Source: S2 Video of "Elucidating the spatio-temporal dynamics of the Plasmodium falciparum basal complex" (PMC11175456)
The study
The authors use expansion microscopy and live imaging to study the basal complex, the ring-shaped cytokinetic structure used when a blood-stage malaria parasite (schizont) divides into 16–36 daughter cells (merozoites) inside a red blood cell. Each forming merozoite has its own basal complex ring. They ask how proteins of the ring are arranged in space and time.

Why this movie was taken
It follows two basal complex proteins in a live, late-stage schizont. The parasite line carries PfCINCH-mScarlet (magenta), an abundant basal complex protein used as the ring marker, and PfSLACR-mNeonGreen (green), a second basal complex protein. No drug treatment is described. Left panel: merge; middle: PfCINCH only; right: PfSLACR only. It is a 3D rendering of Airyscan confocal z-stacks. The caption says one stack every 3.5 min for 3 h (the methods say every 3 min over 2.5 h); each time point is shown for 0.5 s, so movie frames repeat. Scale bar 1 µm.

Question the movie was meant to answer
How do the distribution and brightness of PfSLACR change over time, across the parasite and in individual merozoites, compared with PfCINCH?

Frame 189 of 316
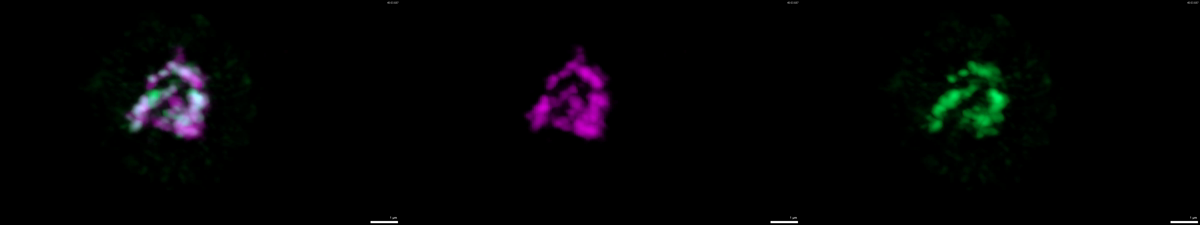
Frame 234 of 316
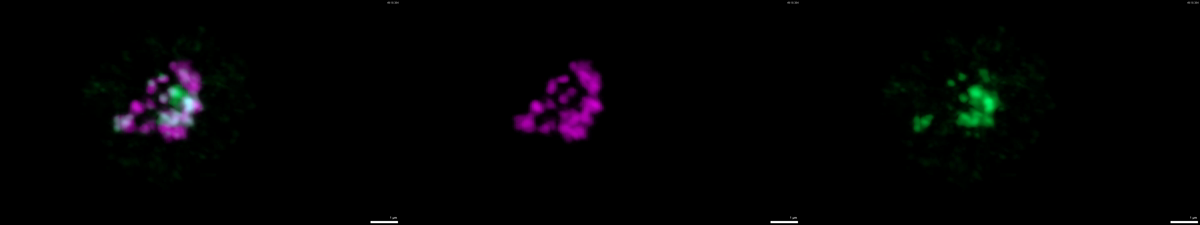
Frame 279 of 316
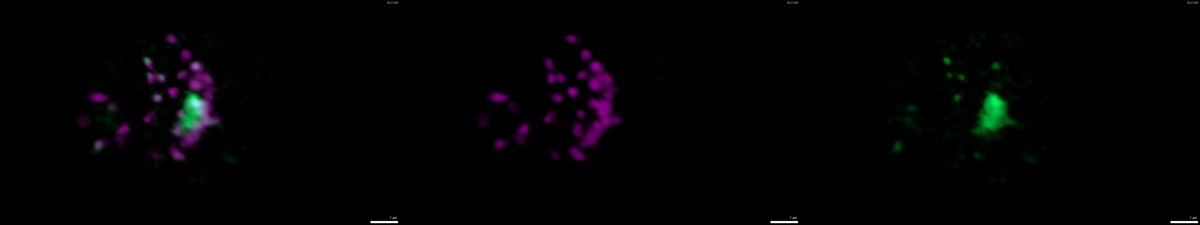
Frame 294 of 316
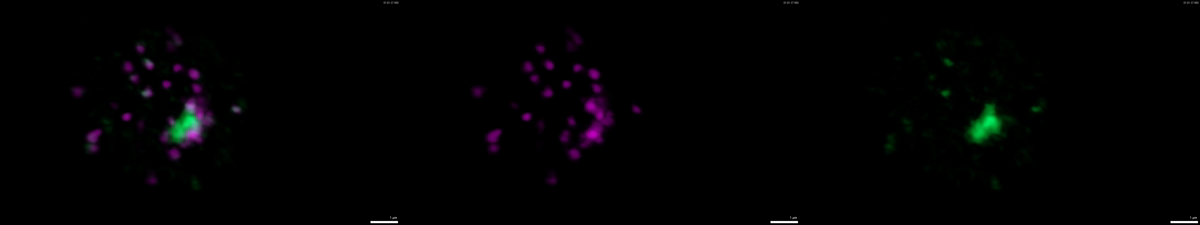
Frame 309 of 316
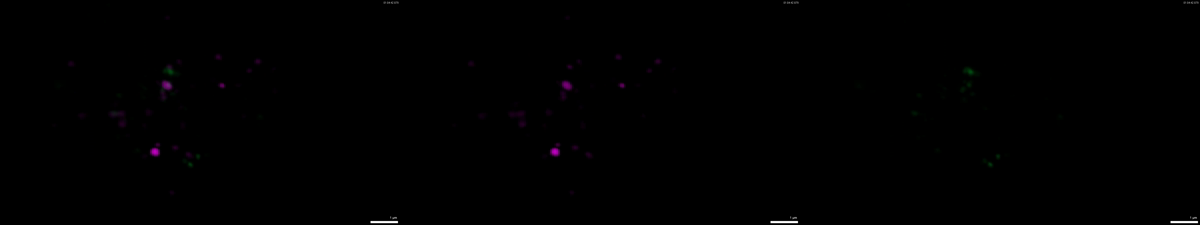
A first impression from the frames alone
A PfSLACR-rich, PfCINCH-poor body about 1 µm wide persists and condenses as the daughters leave. Frames: PfSLACR gathers into a cluster with little PfCINCH (frames 212-265) that is a compact mass by 279-294. PfSLACR elsewhere fades and most dispersed PfCINCH spots lack it. Earlier measurement found that the mass gains share but not signal, so the array's lost PfSLACR has not simply accumulated there. Inference: one fraction is shed and retained, perhaps in the residual body or a membrane remnant, while another is degraded or becomes diffuse. A simple model in which all PfSLACR is degraded on the rings would not leave this body. Caveats: a single schizont is followed, and no residual-body marker is present.

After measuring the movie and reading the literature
Discarded ring protein clumps as malaria daughters separate
In the one malaria parasite filmed here, the ring protein PfSLACR fades from most daughter rings while some of it remains in one compact clump between them, which the source paper already reports and places in the leftover cell material called the residual body.

Three tests that a causal account needs could not be run: a residual-body marker, tracking of protein off the rings, and a bleaching control on raw stacks. What follows is what the rendered movie shows in one schizont.

When a schizont finishes dividing, each daughter keeps a closed basal ring. PfCINCH stays on those rings, but PfSLACR mostly does not. From frame 204 a patch with PfSLACR and little PfCINCH lies inside the array, and by 279-294 it is one compact mass.

The observation holds. CINCH-poor signal is 14-57% of all PfSLACR in 7 of 7 time points from frame 207 to 297, and at most 7% in all 14 earlier ones. At 297 the mass is about 1.4 by 0.8 µm with little PfCINCH in it. The median ratio on CINCH spots falls from 0.78 to 0.18 of its starting value between frames 162 and 297, though 10 of 23 spots keep at least 0.25.

Does the mass gain signal? A fixed disc does not (0.09 to 0.105 of the starting total). CINCH-poor pixels rise from about 0.01-0.02 to 0.08 between frames 177 and 297, but outline pixels reach 0.06 earlier at the looser of the two strict ratios. Share clearly rises; accumulation is only moderately supported, and transfer from the rings is inferred.

The interpretation is half right. Shedding into a retained body, probably the residual body, is supported mainly by the paper. A degraded fraction is not shown: PfSLACR falls to 0.35 but PfCINCH also falls to 0.44. Two points keep it open. In S1, PfMyoJ falls to 0.12 while PfCINCH holds at 0.69, and the paper's 0.68 retained for PfSLACR comes from a rectangle with no described background subtraction.

Repeats: S1 (PfMyoJ) is the only clear one among four other movies, and its bodies do not grow steadily. S3, S4 and S10 are early, ambiguous or lack the proteins. In the paper's figures 4 of 5 live PfSLACR schizonts show a clear mass; S2 Fig C does not.

Nothing here is new. Figure 4, 'PfMyoJ and PfSLACR are removed from the basal complex to the residual body', uses this video and outlines the residual body; Fig 3, S2 and S3 add fixed, expanded and replicate cells. PfPPP8 is the contrasting protein judged degraded. The finding is real and already published; only how much PfSLACR is kept remains unsettled.

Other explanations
1. Rings stacked in depth look like a mass. For: it is a projection, and some CINCH spots overlap its edge. Against: the CINCH-only panel is dark in the mass (21-46 grey levels at frames 252-297, against a ring 90th percentile of 109-146), and Fig 4B shows the same. The decisive test, raw stacks, is unavailable. About 4%.

2. Part of the lost PfSLACR is degraded or becomes diffuse. For: the rendered total falls 0.42 to 0.15 (frames 177-297) while CINCH-poor signal gains only about 0.07. In S1, PfMyoJ falls to 0.12 while CINCH stays at 0.69, so there the parallel-loss argument fails; a different bleaching rate of the two fluorophores is untested. Against: in S2 CINCH falls nearly as much; the dim halo does not grow (0.085 at 177, 0.083 at 237, then down); the paper plots about 0.68 retained and says 'not degraded'. Its rectangle mean has no described background subtraction; an arbitrary offset of 15 grey levels turns 0.35 into 0.66 here, an illustration only. About 30%, undecided.

3. A cluster of unreleased merozoites with SLACR-rich rings. For: nearby CINCH spots. Against: CINCH-poor core. About 8%.

4. Free mNeonGreen or autofluorescence. Against: PfSLACR-mCherry and PfMyoJ-mNeonGreen share agglomerates (S3 Fig E), and epitope-tagged forms agglomerate. Untagged parasites were not available. About 2%.

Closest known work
Nearest: PMC11175456 (source, passages and figures opened): same movie, same protein, same central agglomerate and uneven ring depletion. What is left as new: nothing in the observation; only a finer statement of share against absolute signal, and doubt about the size of the retained fraction.
PMC10317984 (opened, passages found): identifies PF3D7_0214700 (PfSLACR) and PfMyoJ as basal complex proteins; PfPPP8 leaves the ring before contraction ends and is judged actively degraded, a different fate.
PMC4760376 (opened, passages found): BTP1 and MORN1 on the basal complex; the passages seen do not report such a body.
PMC8653832 and PMC6522492: titles and openings only, not opened.
TgCSAR1 in the Toxoplasma residual body: known only through the source paper's discussion.

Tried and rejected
Whole-movie loss as evidence of degradation: rejected for S2 because CINCH falls alongside; it does not fall alongside in S1, so S1 stays open. A 1.3x ratio for SLACR-rich objects: rejected early in the movie because it picks up outline pixels. S4 neighbour as a repeat: rejected as proof because its CINCH-poor share at 2x was already 0.72 before it burst. Growth of the bodies in S1: not found; their absolute signal is about 0.15-0.18 from frame 151 on, dips to 0.06-0.07 at 196 and ends near 0.07. Per-frame display rescaling: unlikely, since peak green drops to 72 at frame 312, but clipping cannot be excluded. S10 as a negative control: rejected, it carries neither protein. Reading time stamps: too small.

